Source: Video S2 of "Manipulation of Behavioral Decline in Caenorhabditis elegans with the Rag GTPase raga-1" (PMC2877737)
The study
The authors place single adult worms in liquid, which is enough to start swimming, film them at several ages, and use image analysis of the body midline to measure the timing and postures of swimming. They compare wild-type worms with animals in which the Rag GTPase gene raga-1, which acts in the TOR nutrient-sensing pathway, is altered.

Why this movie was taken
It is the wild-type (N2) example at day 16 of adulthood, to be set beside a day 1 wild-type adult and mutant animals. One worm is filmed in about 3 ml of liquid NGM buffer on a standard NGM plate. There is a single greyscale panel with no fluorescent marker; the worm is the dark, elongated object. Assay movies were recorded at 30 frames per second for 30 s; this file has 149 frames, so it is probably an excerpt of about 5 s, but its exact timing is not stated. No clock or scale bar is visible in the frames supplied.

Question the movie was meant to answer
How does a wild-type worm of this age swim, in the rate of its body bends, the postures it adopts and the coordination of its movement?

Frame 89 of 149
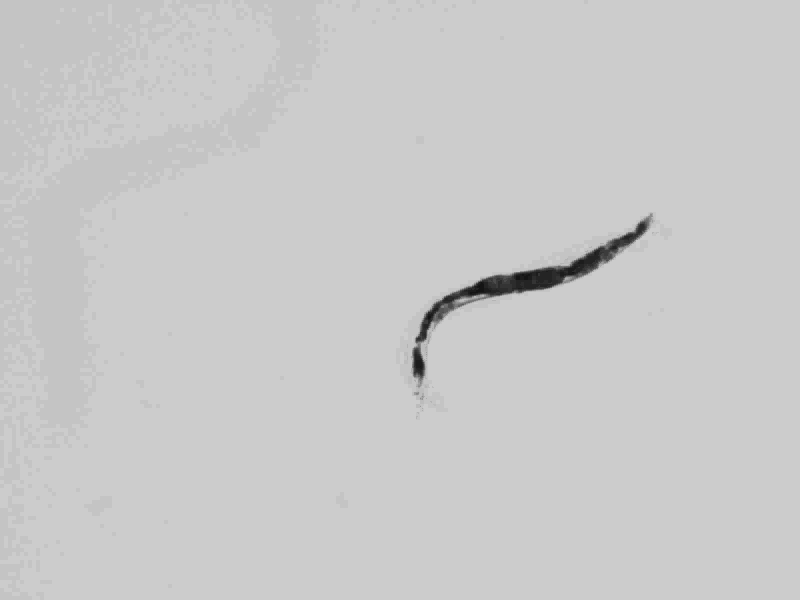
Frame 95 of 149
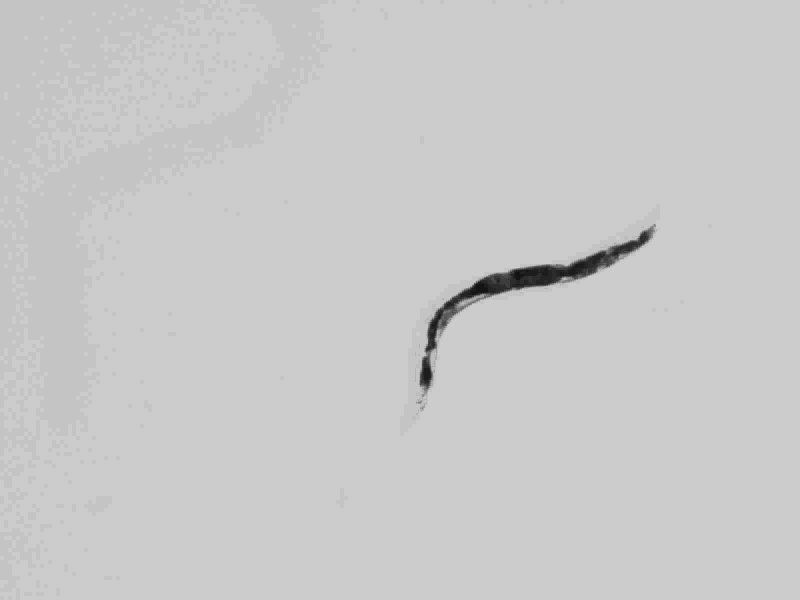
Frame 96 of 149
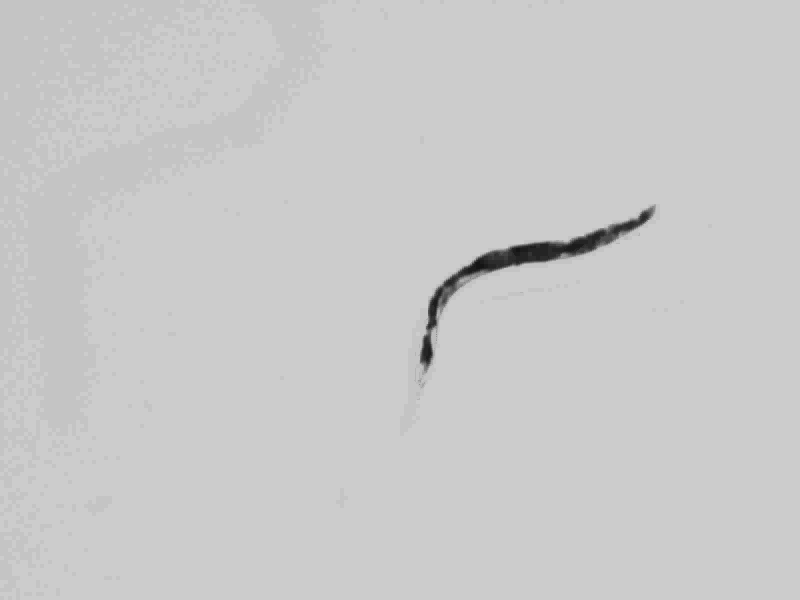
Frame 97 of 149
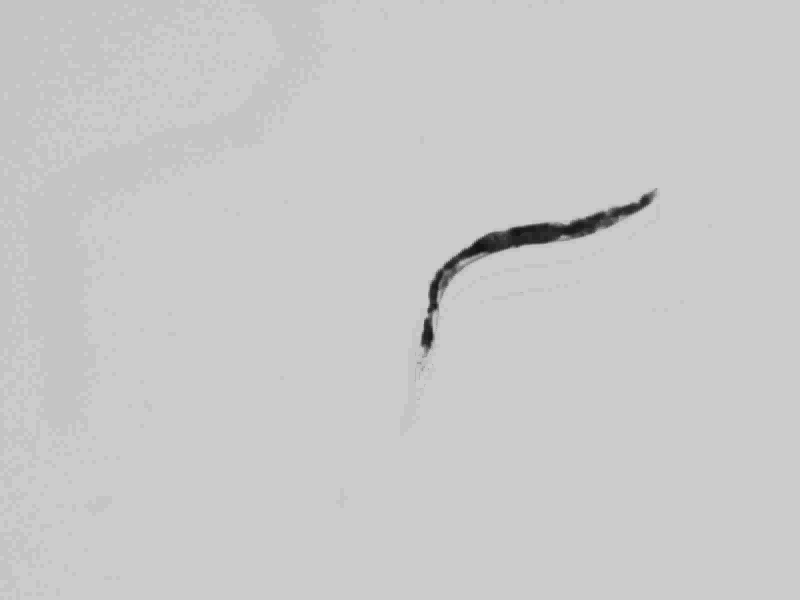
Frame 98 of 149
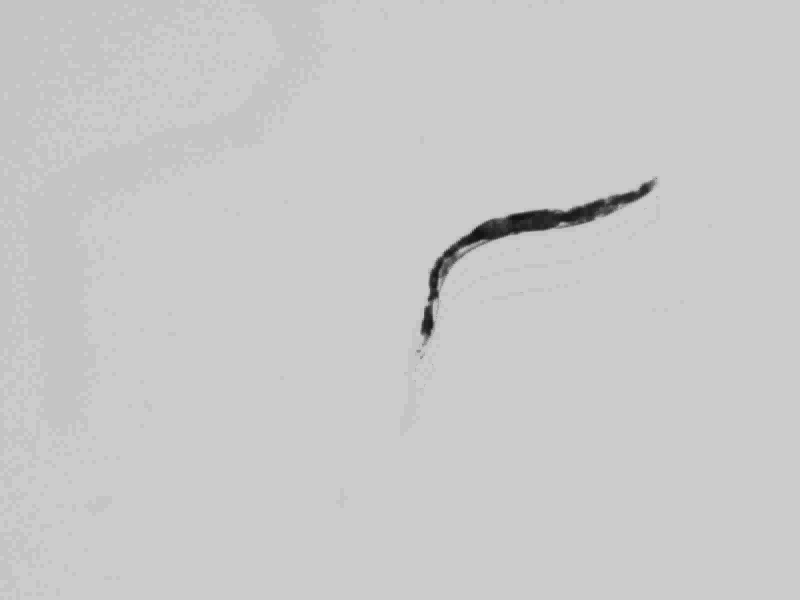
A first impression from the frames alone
Rear re-flexes by counter-rotation with the midbody, favouring local muscle activity over passive lag. Seen: from frame 77 to 89 the midbody tilts roughly 10° one way while the rear tilts roughly 15-20° the other way, making a new kink at their junction. The anterior bend has not yet passed through the midbody. Inference: a passive tail dragging behind a rotating midbody would keep its orientation or lag, not turn actively the opposite way and away from straight. Opposite rotations on the two sides of a joint are what an internal contraction there would give. The rear may therefore generate a bend out of step with the head. Other work in C. elegans supports rhythm-generating capacity outside the head, so weakened coupling could unmask a posterior oscillator; brief backward drive is an alternative.

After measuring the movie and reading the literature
Old worm's tail straightens, re-bends within one stroke
Once, in the single stroke filmed of one slow-swimming 16-day-old worm, the rear straightened and bent back to its former side before the bend travelling from the head arrived; whether a new muscle contraction or the springing back of a stiff, curved tail bent it back is untested.

Did the tail of an old wild-type swimmer bend again by itself? The film holds one such event, in one full cycle of one worm. No activity was recorded and no second day-16 wild-type cycle is available, so cause and recurrence are untested.

The motion is real. Between frames 77 and 89 the tail turns +26 deg and the midbody -8 deg, under nine tracking settings and on refreshed frames. One usable background speck shows the plate in the same place at frames 76 and 91, although it read 4 px aside at 61.

The reader saw the second half of a larger event. The tail had been held about 48 deg to one side of the midbody, straightened to -5 by frame 76, returned to +28 at 89-90, then straightened again at 112. The rear changes nearly together while the anterior bend is still in the front half. In three of three other movies measured, bends travel continuously and tail and head beats match, apart from a one-extremum difference in the raga-1(GF) movie that may be an edge effect.

The reader's argument needs correction. Opposite turning at a joint does not reveal a contraction there. It occurs in 39% of scored frames here and 40-61% in the other movies, and force balance gives the midbody turn: about -4.5 deg from the rear's shape change and -4.3 from the front's.

A better test keeps part of the conclusion. A passive elastic rear driven by the measured front failed to straighten and return in 14 of 14 simulations. The model recovers observed angles within 2 deg over frames 60-94 when the full shape is imposed, but drifts 4-11 deg after frame 103, and uneven stiffness and walls were not modelled. A local change of rear torque is therefore likely (inference, about 80%). Against an active re-bend: released straight at frame 77, a stiff rear with a curved rest shape gives +23.6 and -9.2 deg, close to the observed +24.4 and -8.0, though too early. New contraction and elastic return are about even.

The paper stresses preserved coordination and, in what I read, does not describe the event. Its Fig S4C plots an old wild-type worm whose tail keeps one curvature while waves fade before it. Fig S1 was not opened. The nearest known result is independent head and tail bending under manipulation and in mutants (PMC5780042); tail-initiated reverse swimming is also known (PMC4102393), but this bend does not run forward. What is left is one extra rear bend in one unmanipulated old worm. A posterior oscillator is permitted, not shown. Counting tail against head beats in 30 s films of several day-16 worms would settle recurrence.

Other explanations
1. Passive drag or lag throughout: failed in 14 of 14 runs, within the model limits stated; about 10%.
2. Elastic recoil to a curved set shape after a brief straightening: reproduces the size, not the timing, of the return; about 40%. Stiffness and rest shape were fitted to this movie; the straightening still needs a rear cause, so this is one form of the best reading.
3. Counter-rotation as evidence of contraction: rejected as a diagnostic. Rear shape change alone turns the midbody -4.5 deg and front shape change alone -4.3, together the -8 to -9 seen. Tail and midbody turn oppositely in 39% of scored frames here and 40-61% in the other three movies.
4. Posterior rhythm generator: allowed, about 15%; one extra beat is not a rhythm.
5. Brief backward swimming: a tail-to-head wave should run forward; the rear bend stays in the rear; about 7%.
6. Roll or head lift: known in old worms; darkness and kink steady, but depth is not visible and S3 was not compared; about 8%.
7. Codec and tracking: unlikely. Plate movement: unlikely, on one speck.
Items 2 and 4 are not exclusive of the best reading, so these do not sum to 100%.

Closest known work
Nearest: PMC5780042 (opened by passages): head and tail can bend at different frequencies on neck inhibition, in mixed viscosity, and without inhibition in unc-7, unc-9, unc-49 and AVB-ablated worms. Same: rear bending discontinuous with the front. Differs: repeated faster tail oscillation after manipulation or mutation. What is left as new is one extra rear bend in one unmanipulated aged wild type.
PMC4102393 CeleST (opened by passages): tail-initiated reverse swimming in about 15% of 30 s young-adult trials, and ageing swim scores. Differs: waves run to the head.
PMC2877737 (opened): standing tail curvature in old worms.
PMC8560089 (listing only): relaxation-oscillator model; not opened.

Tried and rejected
Compression artefact (kink present on refreshed frames 76 and 91); tracking sensitivity (nine settings); passive lag (14 runs); counter-rotation as a signature (common in the controls and explained by force balance). The first automatic particle list caught only picture-edge noise; template matching then gave one usable speck of five. Passive recoil from frame 77 with a straight rest shape (rms 10.3), the early-plateau rest shape (12.0) or the frame-89 shape (9.2) fitted worse than the time-averaged one (6.3). Head angles were not relied on because the head is pale. The movie could not be matched to a specific published matrix.

